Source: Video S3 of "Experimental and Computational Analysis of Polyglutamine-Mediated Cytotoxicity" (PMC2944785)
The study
The authors use fluorescent reporters in living cells and stochastic computer modelling to examine how a polyglutamine protein, proteasome function, the stress kinase p38MAPK, reactive oxygen species, inclusion bodies (large protein aggregates) and cell survival are related.

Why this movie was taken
It is the proteasome inhibitor condition, to be compared with untreated cells filmed separately. Human U87MG glioblastoma cells were transiently transfected with one construct encoding both HttQ103-YFP (a huntingtin fragment with 103 glutamines) and mRFPu, a red protein with a degron that is normally degraded quickly by the proteasome, so its level reports proteasome activity. Proteasome Inhibitor I (25 µM) was added 24 h after transfection. Single panel: merge of brightfield phase contrast (grey), YFP and RFP (red); the two signals overlap in the merge. Cells without colour show no detectable reporter. 10× objective, one image every 10 min, stated total 24 h from 24 h after transfection (the file has 137 frames, nearer 23 h). No clock or scale bar.

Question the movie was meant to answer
With the inhibitor present, how do the level and distribution of the YFP and red signals, and the appearance of the cells, change over time, if at all?

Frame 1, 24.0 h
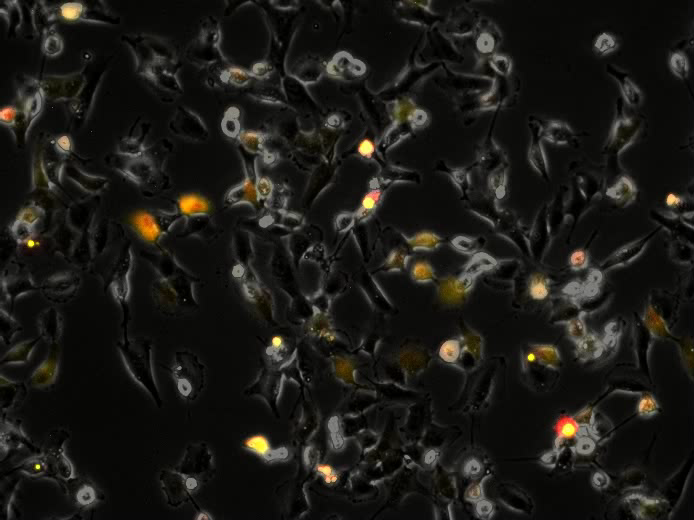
These U87MG glioblastoma cells must make, fold and destroy proteins in balance, and the transfected ones carry an extra load. HttQ103-YFP has a glutamine tract far beyond the disease threshold of about 40, so it can stay soluble or nucleate into an inclusion that draws in more of the protein. mRFPu carries a degron, so a working proteasome should keep it scarce, and its build-up reports failing degradation, though plasmid dose also raises it. Blocking the proteasome now asks whether mRFPu and HttQ103 accumulate, whether inclusions follow, and whether cells survive.

At the start, the population is already mixed. Most cells show no reporter and lie spread and spindle-shaped, attached to the dish. Many expressing cells hold diffuse HttQ103-YFP, with mRFPu varying from faint to strong. A few have already packed YFP into one compact, intense spot, probably an inclusion, with little diffuse YFP left around it. One rounded cell has strong mRFPu surrounding such a spot, suggesting impaired degradation there, probably before the inhibitor could act. Rounded, phase-bright cells, some without reporter, may be dividing, loosely attached or dying; transfection stress could contribute. This is therefore the baseline against which later changes must be judged.

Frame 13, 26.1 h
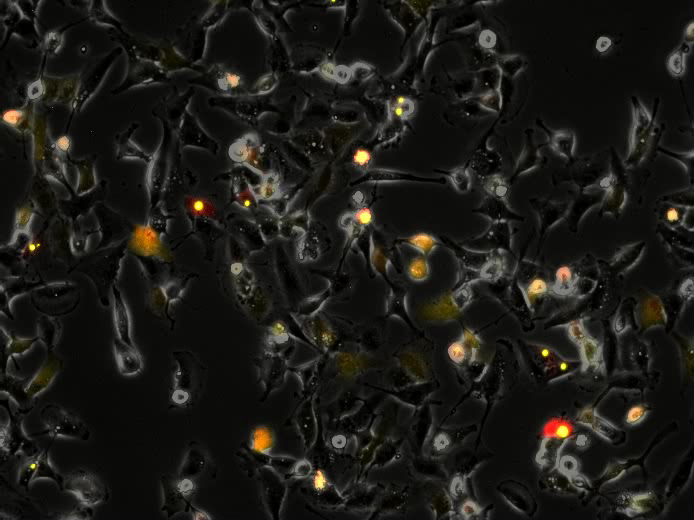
In several cells HttQ103 switches abruptly from soluble to aggregated. One of two neighbouring, strongly expressing cells holds diffuse YFP until at least 24.4 h, but by 24.7 h it has a single compact inclusion and almost no diffuse YFP. At least three others follow by about 25.1 h, one forming two foci and another forming its focus beside a cell that already had one. A long wait followed by collapse within some 20 minutes fits a rare nucleation step, after which the seed rapidly captures the soluble pool.

mRFPu stays largely diffuse around the new inclusions, so the degron reporter is not swept in wholesale. Its redder look there is partly unmasking as overlapping YFP leaves, not proof of accumulation. Most dim expressors, and the first cell's bright neighbour, remain diffuse, with no general mRFPu rise yet. The newly converted cells stay attached, so aggregation has not killed them within this time. Inhibition may favour nucleation by sparing HttQ103, but inclusions predated it, so only the untreated cells can test this.

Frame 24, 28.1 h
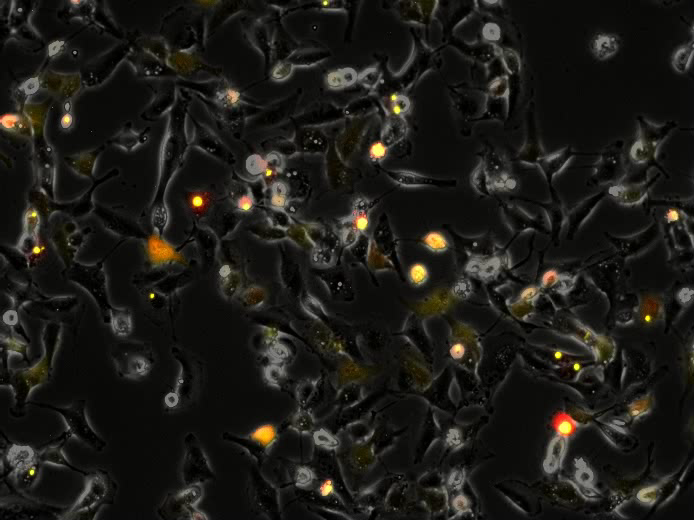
Nucleation continues, now also in a weak expressor. A dim cell just beyond the first converter's bright neighbour still holds diffuse YFP at 26.8 h, but by 27.2 h it has a small focus and later little diffuse signal, fitting a small soluble pool feeding a small inclusion. A rounded cell also forms a focus by 27.2 h, and a spread cell with more mRFPu does so between 27.7 and 28.1 h, its mRFPu staying diffuse. The bright neighbour remains soluble, so expression level alone does not set the timing.

Some inclusion-bearing cells now change shape. One rounds up by about 27 h, the first converter has contracted around its inclusion by 28.1 h, and the strongest mRFPu cell pulls in its body. This qualifies the earlier note: converts stay attached only for a while. Stress or early death is likely, and shrinkage can concentrate mRFPu without new accumulation. But the two-focus cell stays spread, and a rounded reporter-free cell turns granular, so inclusions are not the only possible cause. Dim expressors show no clear general mRFPu rise.

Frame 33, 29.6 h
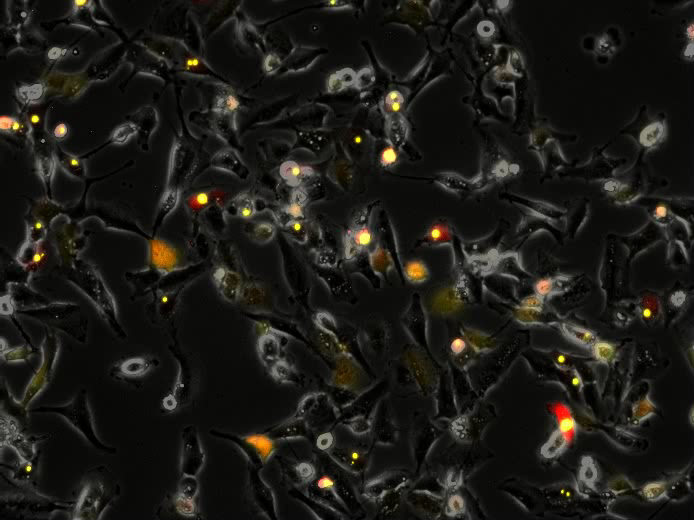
HttQ103 nucleation is now running faster across the culture, mostly in dim expressors. At least six convert: a spread cell forms two adjacent foci between 28.6 and 28.9 h, and others gain a focus, or a pair, by 28.9, 29.3 or 29.6 h. A strong expressor goes from diffuse YFP to one large inclusion between about 28.9 and 29.6 h, leaving mRFPu diffuse. Yet the first converter's bright neighbour stays soluble. Blocked degradation may be raising the nucleation chance, but longer expression would too.

Inclusions do not commit a cell to prompt death. The first converter and the strongest mRFPu cell extend again by 29.6 h, so their earlier contraction was reversible and not, as I suggested, likely early death. By contrast, a rounded cell beside the first converter loses its mRFPu between about 28.6 and 29.3 h but keeps its inclusion. Membrane rupture probably released soluble protein while the aggregate stayed trapped. Dim cells still show no clear general mRFPu rise.

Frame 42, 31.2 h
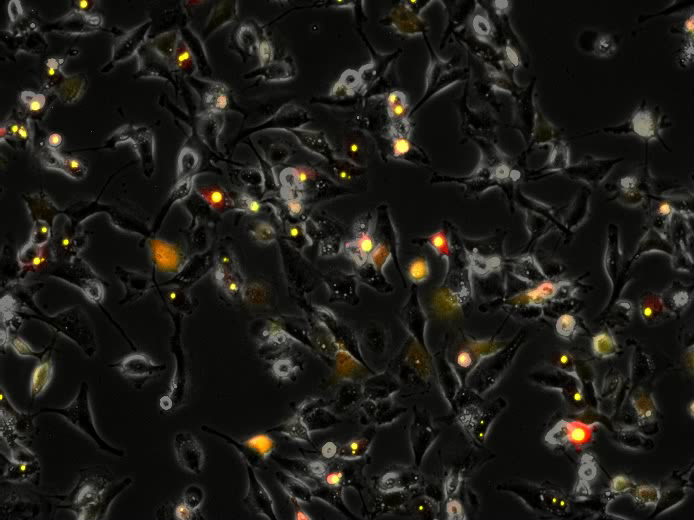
HttQ103 keeps nucleating, now mostly where the soluble pool is small. A heavily vacuolated cell with barely detectable YFP gains one tiny focus by about 30.0–30.2 h and a second by 30.4 h. Two foci also form in a dim cell, or in adjoining ones, by about 30.4 h, and further dim expressors convert by about 31.1 h. Their foci remain small, as limited supply would predict, whereas the first converter's bright neighbour and two other strong expressors remain soluble. That again argues for chance or cell state alongside concentration.

mRFPu now begins to build up in some cells. The area in which it exceeds YFP grows by about a tenth in this interval, and one spread cell that was dim holds roughly five times more mRFPu than at 26 h with only slightly more YFP. Its HttQ103 is still soluble, so this is accumulation and not unmasking; failing degradation or continued expression could cause it. Many other dim cells show no rise.

The strongest mRFPu cell, elongated until 30.0 h, rounds up by 30.2 h and stays compact but keeps its mRFPu, so its membrane is probably intact. Whether this second contraction reverses is still open. A rounded reporter-free cell turns opaque and spiky, probably stressed or dying, so toxicity need not involve inclusions. The vacuoles could reflect inhibitor-induced ER stress, known in other cells.

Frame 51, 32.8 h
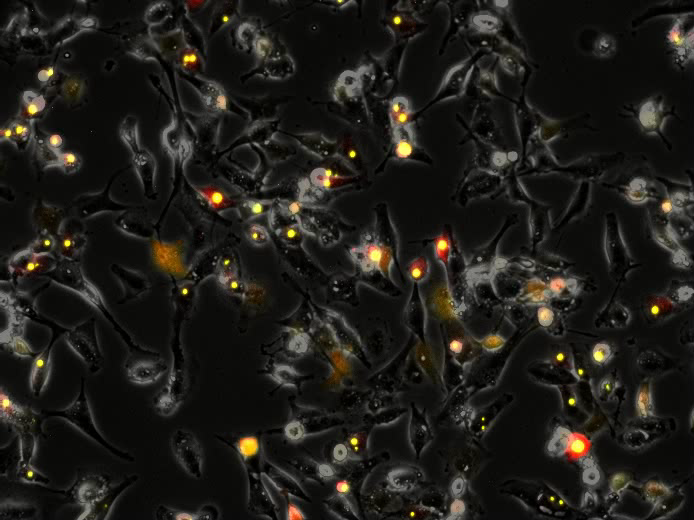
HttQ103 nucleation now reaches both strong and weak expressors. A rounded, strongly expressing cell, diffuse at 31.2 h, has a focus at its edge by 31.4 h, and by 31.8 h little soluble YFP is left outside the inclusion. Its mRFPu stays spread through the cell body, again excluded from the aggregate and probably unmasked rather than newly made. A dim cell gains a focus by about 32.1 h. A spindle-shaped cell, a rounded one and at least one more also convert by 32.8 h. The first converter's bright neighbour has held out throughout, now flatter and fainter, so the waiting time varies widely between similar cells.

Another strong expressor retracts from about 31.8 h and becomes compact and brighter. Rounding alone could concentrate its YFP, so I cannot call that an inclusion. The strongest mRFPu cell stays round and bright, so its second contraction has not reversed, yet it has not visibly leaked. A nearby inclusion-bearing, mRFPu-rich cell instead lengthens, showing that aggregates remain compatible with active shape change. mRFPu goes on rising in a growing minority: about 30 cell bodies now hold clearly more mRFPu than YFP, against about 20 at the start, while many dim cells still hold little.

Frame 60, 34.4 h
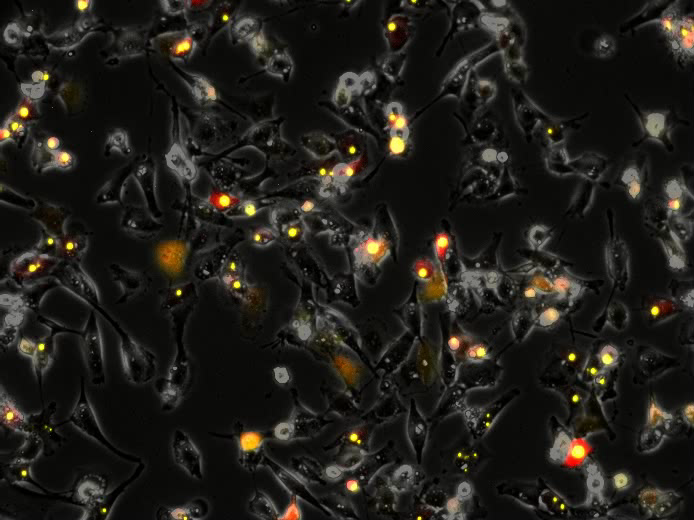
HttQ103 keeps crossing its nucleation barrier, with different outcomes. A strongly expressing oval cell, diffuse at 33.2 h, contracts and brightens by 33.4 h, concentrates YFP by 33.5 h and holds compact inclusion material by 33.9 h. Fainter mRFPu remains around it, so the aggregate again captures HttQ103 selectively. Contraction and condensation overlap too closely to say which drives which. A dim spread cell gains a single focus by about 33.9 h, whereas another dim cell forms several small foci by about 34.2 h, probably because multiple seeds grew before any one drained the pool.

mRFPu makes its steepest rise so far. Cell bodies with clearly more mRFPu than YFP go from about 32 to 40, twice the starting number, and the area they cover grows by more than a quarter. Unmasking cannot explain this, because in cells watched through conversion the excess of mRFPu over YFP does not increase. The degron reporter is therefore accumulating, as weakened degradation would predict, though further expression adds to it. The rise is not uniform: some dim cells show almost none.

The first converter's bright neighbour and several similar cells stay soluble, as does the expressor that retracted earlier, supporting the view that its brightening was not aggregation. The strongest mRFPu cell turns angular by 34.2 h without losing its reporter, hinting at partial re-spreading and continued membrane integrity.

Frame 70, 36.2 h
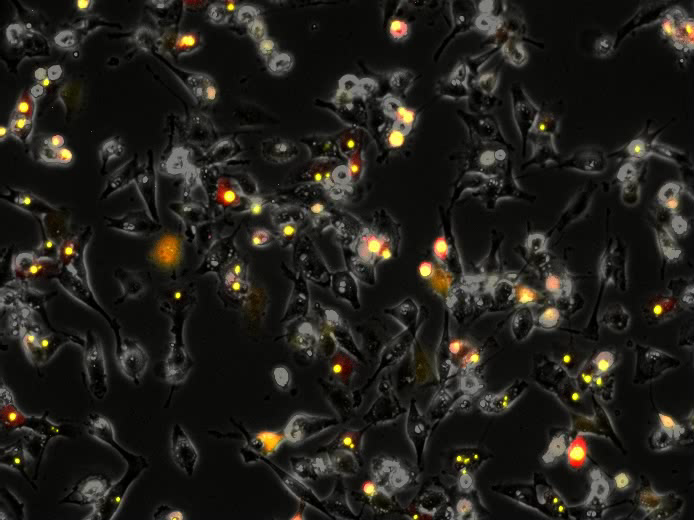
A long-lived soluble pool of HttQ103 collapses in another strong expressor, showing that a cell that resists for 11 h or more can still convert within minutes. Its YFP is diffuse at 35.6 h, has a focus by 35.8 h and is nearly all in one inclusion by 36.2 h, leaving an mRFPu haze through the cell body. This cell began dim, and its mRFPu had already climbed about tenfold since 26 h while its soluble YFP less than doubled; the conversion itself adds none. In this cell, therefore, reporter accumulation came before the visible inclusion and was not caused by it.

Beside an existing large inclusion, diffuse material contracts and forms a second focus by 35.8 h, probably in an adjoining cell. A dim cell gains one by 35.3 h. Other strong expressors remain soluble.

Two inclusion-bearing, mRFPu-rich cells round up, by about 35.3 and 35.6 h. Their mRFPu looks brighter but is retained, which fits contraction without membrane rupture; earlier reversals mean I cannot yet call this death. Conversely, a compact strong expressor extends again with its YFP still diffuse, so rounding and aggregation are separable. Across the field mRFPu now levels off at about twice its starting extent.

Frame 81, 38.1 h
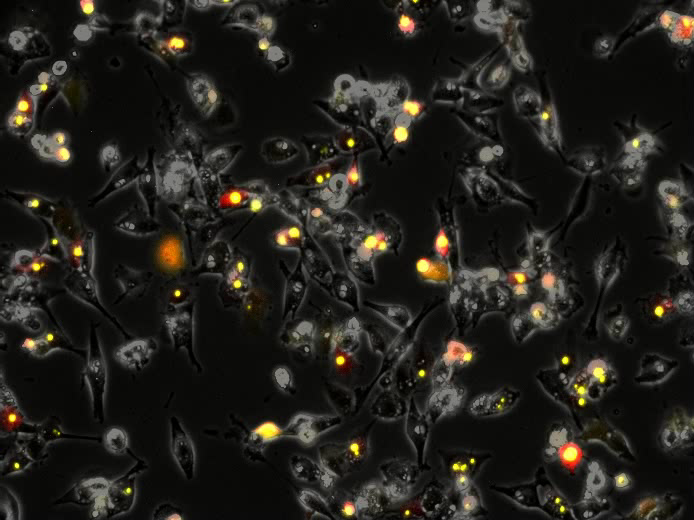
HttQ103 is still nucleating, and one conversion shows its timing cleanly. A dim spread cell holds diffuse YFP until 36.9 h, shows a small focus at 37.1 h and by 37.4 h has one bright focus with its soluble haze almost gone. A strong expressor in a crowded cluster also converts, around 37.4 h, leaving mRFPu around its inclusion. Another strong expressor contracts and brightens from about 37.4 h, but this could be rounding rather than aggregation. The first converter's bright neighbour stays soluble; its YFP is steady while its mRFPu rises by about a quarter, so degradation of the reporter can lag behind synthesis without any visible inclusion.

One strongly fluorescent cell without an obvious inclusion loses its reporter between 36.2 and about 37.1 h, leaving granular cells there. It probably lysed, releasing soluble protein, which suggests that death need not await a visible inclusion. Meanwhile an inclusion-bearing, mRFPu-rich cell that had rounded tapers out again by 38.1 h, and the strongest mRFPu cell is rounded once more, with its reporter retained. Summed over the field mRFPu is now steady, so gains in some cells are balanced by losses in others.

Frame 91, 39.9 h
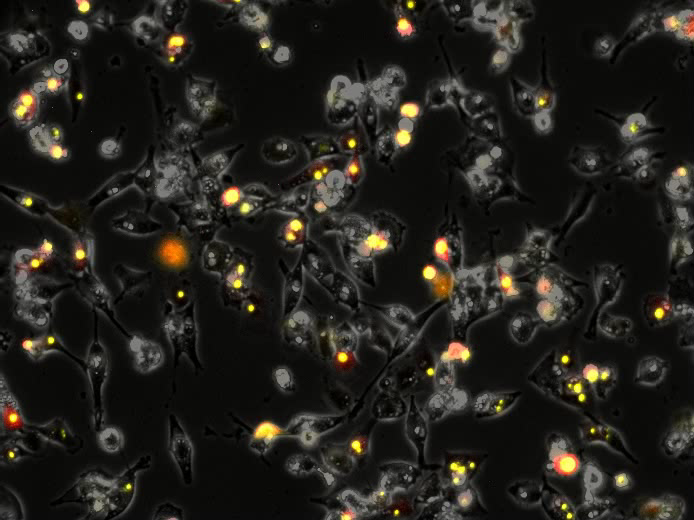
HttQ103 goes on nucleating mainly in weak expressors that had stayed soluble for over 14 h. One dim cell holds diffuse YFP until about 38.6 h and has a single focus by 39.0 h; a second gains its focus by about the same time. A third stays diffuse until about 39.4 h, then carries two foci by 39.9 h, with its haze largely gone and its body still spread. Small pools thus still collapse abruptly, while the first converter's bright neighbour and another strong, rounder expressor remain soluble. Concentration alone still does not explain the order.

Cell shape keeps changing independently of aggregation. An mRFPu-rich cell draws in around its inclusion by about 39.0 h, keeping its reporter, so its membrane is probably intact. A reporter-free spindle cell shortens from about 39.0 h and is round and phase-bright by 39.9 h, either stressed or entering division. The bright neighbour also becomes round by 39.9 h, and its mRFPu gains about a further fifth with little change in YFP. Across the field mRFPu holds steady.

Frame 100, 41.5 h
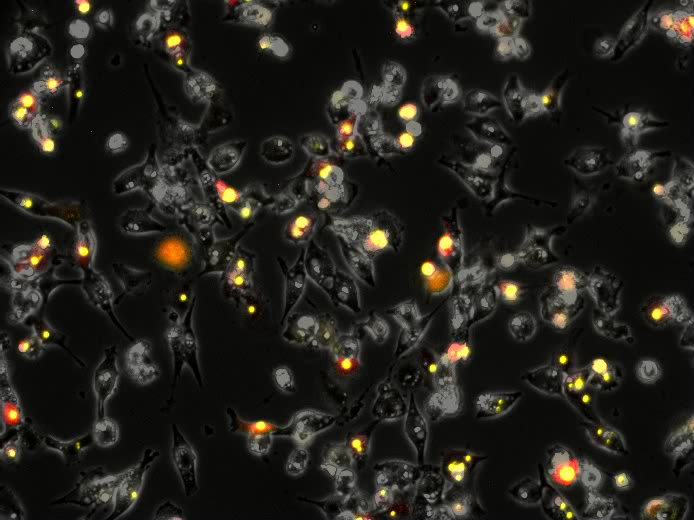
HttQ103 nucleation appears less frequent in this interval, but one strong expressor converts as it re-spreads. That contracted cell holds a broad, intense YFP signal at 40.4 h, begins flattening by 40.6 h and is drawn out by 41.3 h with its YFP still diffuse. By 41.5 h most of it is in one focus, with mRFPu along the extended body. No focus shows in the flattened cell just before, so this is new nucleation and not an older inclusion unmasked by spreading; its earlier brightening was therefore only contraction. In another cell, several adjoining foci become one large mass by about 40.6 h, probably by coalescence, though overlap in projection is possible.

Inclusion-bearing cells remain mobile. One mRFPu-rich cell passes its inclusion-bearing neighbour between 40.2 and 40.9 h, and another elongates by 41.3 h, while a third retracts its process by 40.2 h and stays compact. These cells keep their reporter, so none has visibly lysed. The first converter's bright neighbour is round but still soluble at 41.5 h. Its mRFPu is now about twice that at 34.6 h, with only about 15% more YFP, so reporter turnover has slowed or fallen behind synthesis while HttQ103 stays in solution. Field-wide mRFPu changes little.

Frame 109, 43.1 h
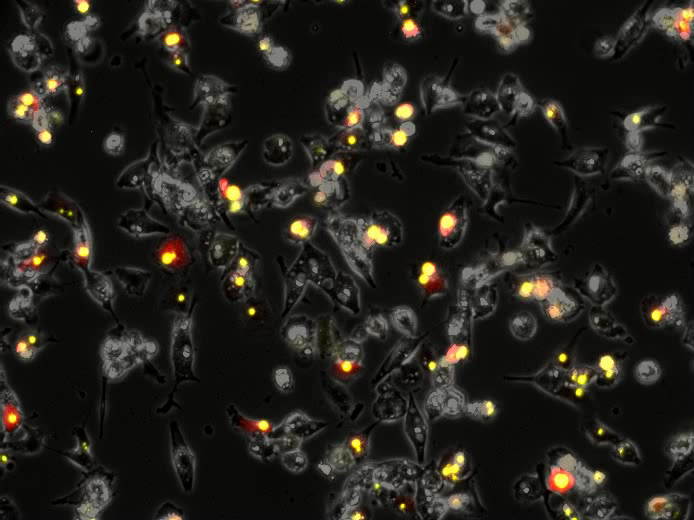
HttQ103 finally nucleates in the two conspicuous strong expressors that had stayed soluble. The first converter's bright neighbour goes first: it is diffuse at 41.5 h, has a focus at its edge at 41.6 h and by 41.8–42.0 h has little YFP outside its inclusion, about 17 h after the first converter. The other, lying beside an older large inclusion, stays diffuse until 42.5 h, shows a tiny focus at 42.7 h and is drained by 43.1 h. Waits of some 18 h ending in collapse within about 20 minutes again fit rare seeding and fast growth. mRFPu remains through both bodies, unmasked as YFP leaves; the neighbour's had doubled beforehand, so its reporter accumulation came before its inclusion.

A dim elongated cell exchanges its haze for two foci by about 42.0 h. The cell that converted while re-spreading has lost nearly all its diffuse YFP by 41.6 h.

A spindle-shaped cell with foci rounds up by 42.7 h, while an mRFPu-rich, inclusion-bearing cell draws in its process but keeps its reporter. With few bright soluble cells left, most visible HttQ103 is now aggregated. mRFPu across the field stays at its plateau.

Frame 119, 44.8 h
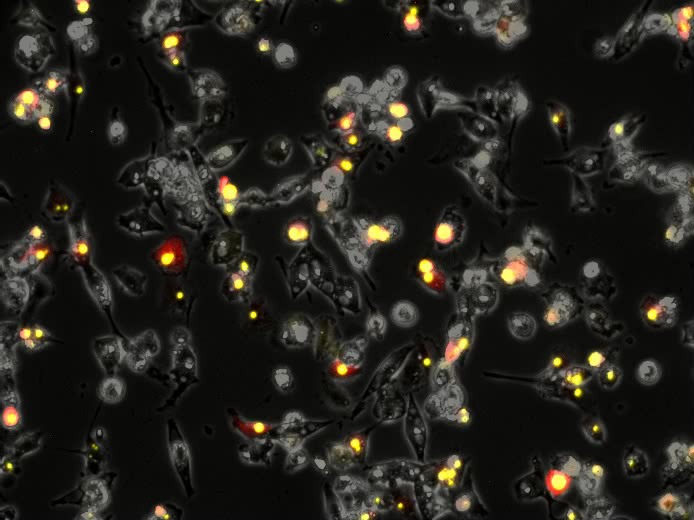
HttQ103 has largely run out of soluble pools to convert: no new focus forms unmistakably in this interval. One dim cell near the middle still holds only a diffuse haze, so a small soluble fraction survives. Slower conversion need not mean a lower nucleation rate, since few candidates remain.

Cell shape and contacts change more than aggregation. An mRFPu-rich, inclusion-bearing cell rounds by about 43.9 h and stays compact, its reporter retained around the inclusion, suggesting an intact membrane. Another, near the edge of the field, also contracts. By contrast, a third lengthens again by 44.8 h, and two focus-bearing cells joined until 44.5 h separate by 44.8 h, so inclusions still permit active movement.

Among reporter-free cells, one shrinks to a phase-bright ball by 43.9 h, probably stressed or dying, whereas a tight clump loosens and partly re-spreads. Inhibitor-exposed cells therefore do not share one fate. mRFPu across the field stays steady at about twice its starting extent, concentrated in some 40 cell bodies.

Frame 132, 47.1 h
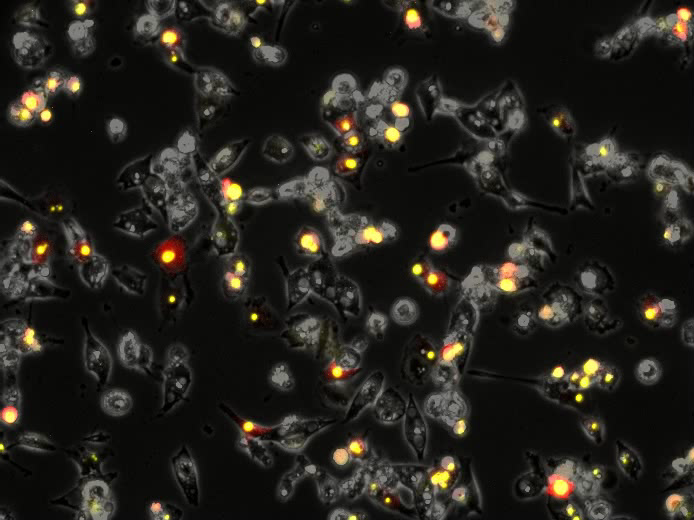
HttQ103 is now almost entirely aggregated in bright expressors, and no new focus forms unmistakably. The dim mid-field cell still holds only diffuse haze, so even this late a small pool can escape nucleation. Touching foci in an mRFPu-bearing pair move apart from about 45.9 h, so they remain distinct aggregates, perhaps in adjoining cells, rather than fusing.

Cell decline continues with and without inclusions. A long, thin spindle cell that had kept its shape around a small focus collapses within about 20 minutes, between 46.2 and 46.4 h, into a compact body beside a cluster of inclusion-bearing cells, probably by losing adhesion. A reporter-free round cell shrinks abruptly between 45.5 and 45.9 h, probably dying. A faintly fluorescent cell beside an inclusion-bearing one rounds from 45.2 h and is a compact, evenly glowing ball by 46.4 h, with signal in both channels. Condensation or dying-cell autofluorescence could explain that, so it is weak evidence for mRFPu accumulation. An mRFPu-rich inclusion-bearing cell instead draws in by 45.5 h and extends again by 47.1 h.

mRFPu stays strong only in certain cells. The inhibitor's own contribution to aggregation and death still needs the untreated comparison.

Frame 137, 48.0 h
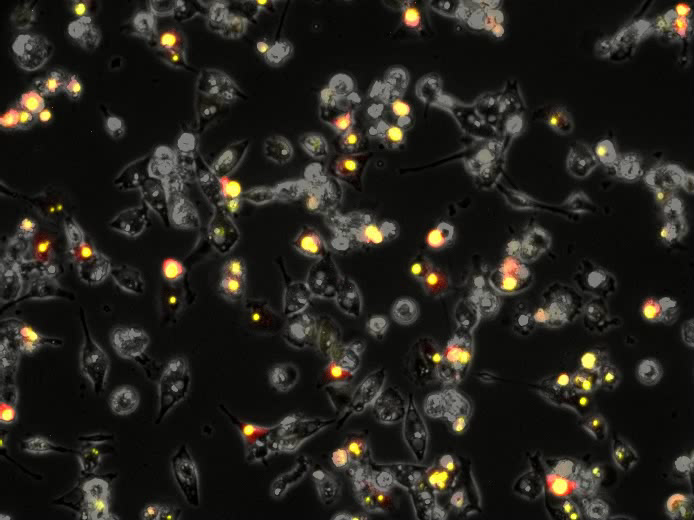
Cells that had tolerated a large inclusion still lose their spread shape, sometimes very fast. The first converter's bright neighbour stays broad and flat around its HttQ103 inclusion until 47.8 h, then by 48.0 h is a small, bright ball covering about half its former area, with mRFPu packed tightly around the aggregate. Such an abrupt collapse, some 6 h after its inclusion formed, suggests loss of adhesion with actomyosin contraction, perhaps early apoptosis. The retained mRFPu argues against membrane rupture, and its sudden brightening reflects concentration rather than new accumulation. Earlier contractions reversed, and the record ends too soon to call this death. At least one other inclusion-bearing cell also compacts, while a reporter-free cell rounds by 48.0 h, so shape loss does not require an inclusion.

Soluble HttQ103 is nearly exhausted. One dim cell seems to gather a faint spot by about 47.8 h, a possible late nucleation, but the mid-field cell stays hazy. mRFPu ends at about twice its starting extent, built up in some 40 cell bodies but not in every dim cell. Degradation therefore seems to have fallen behind in many expressing cells, not uniformly.

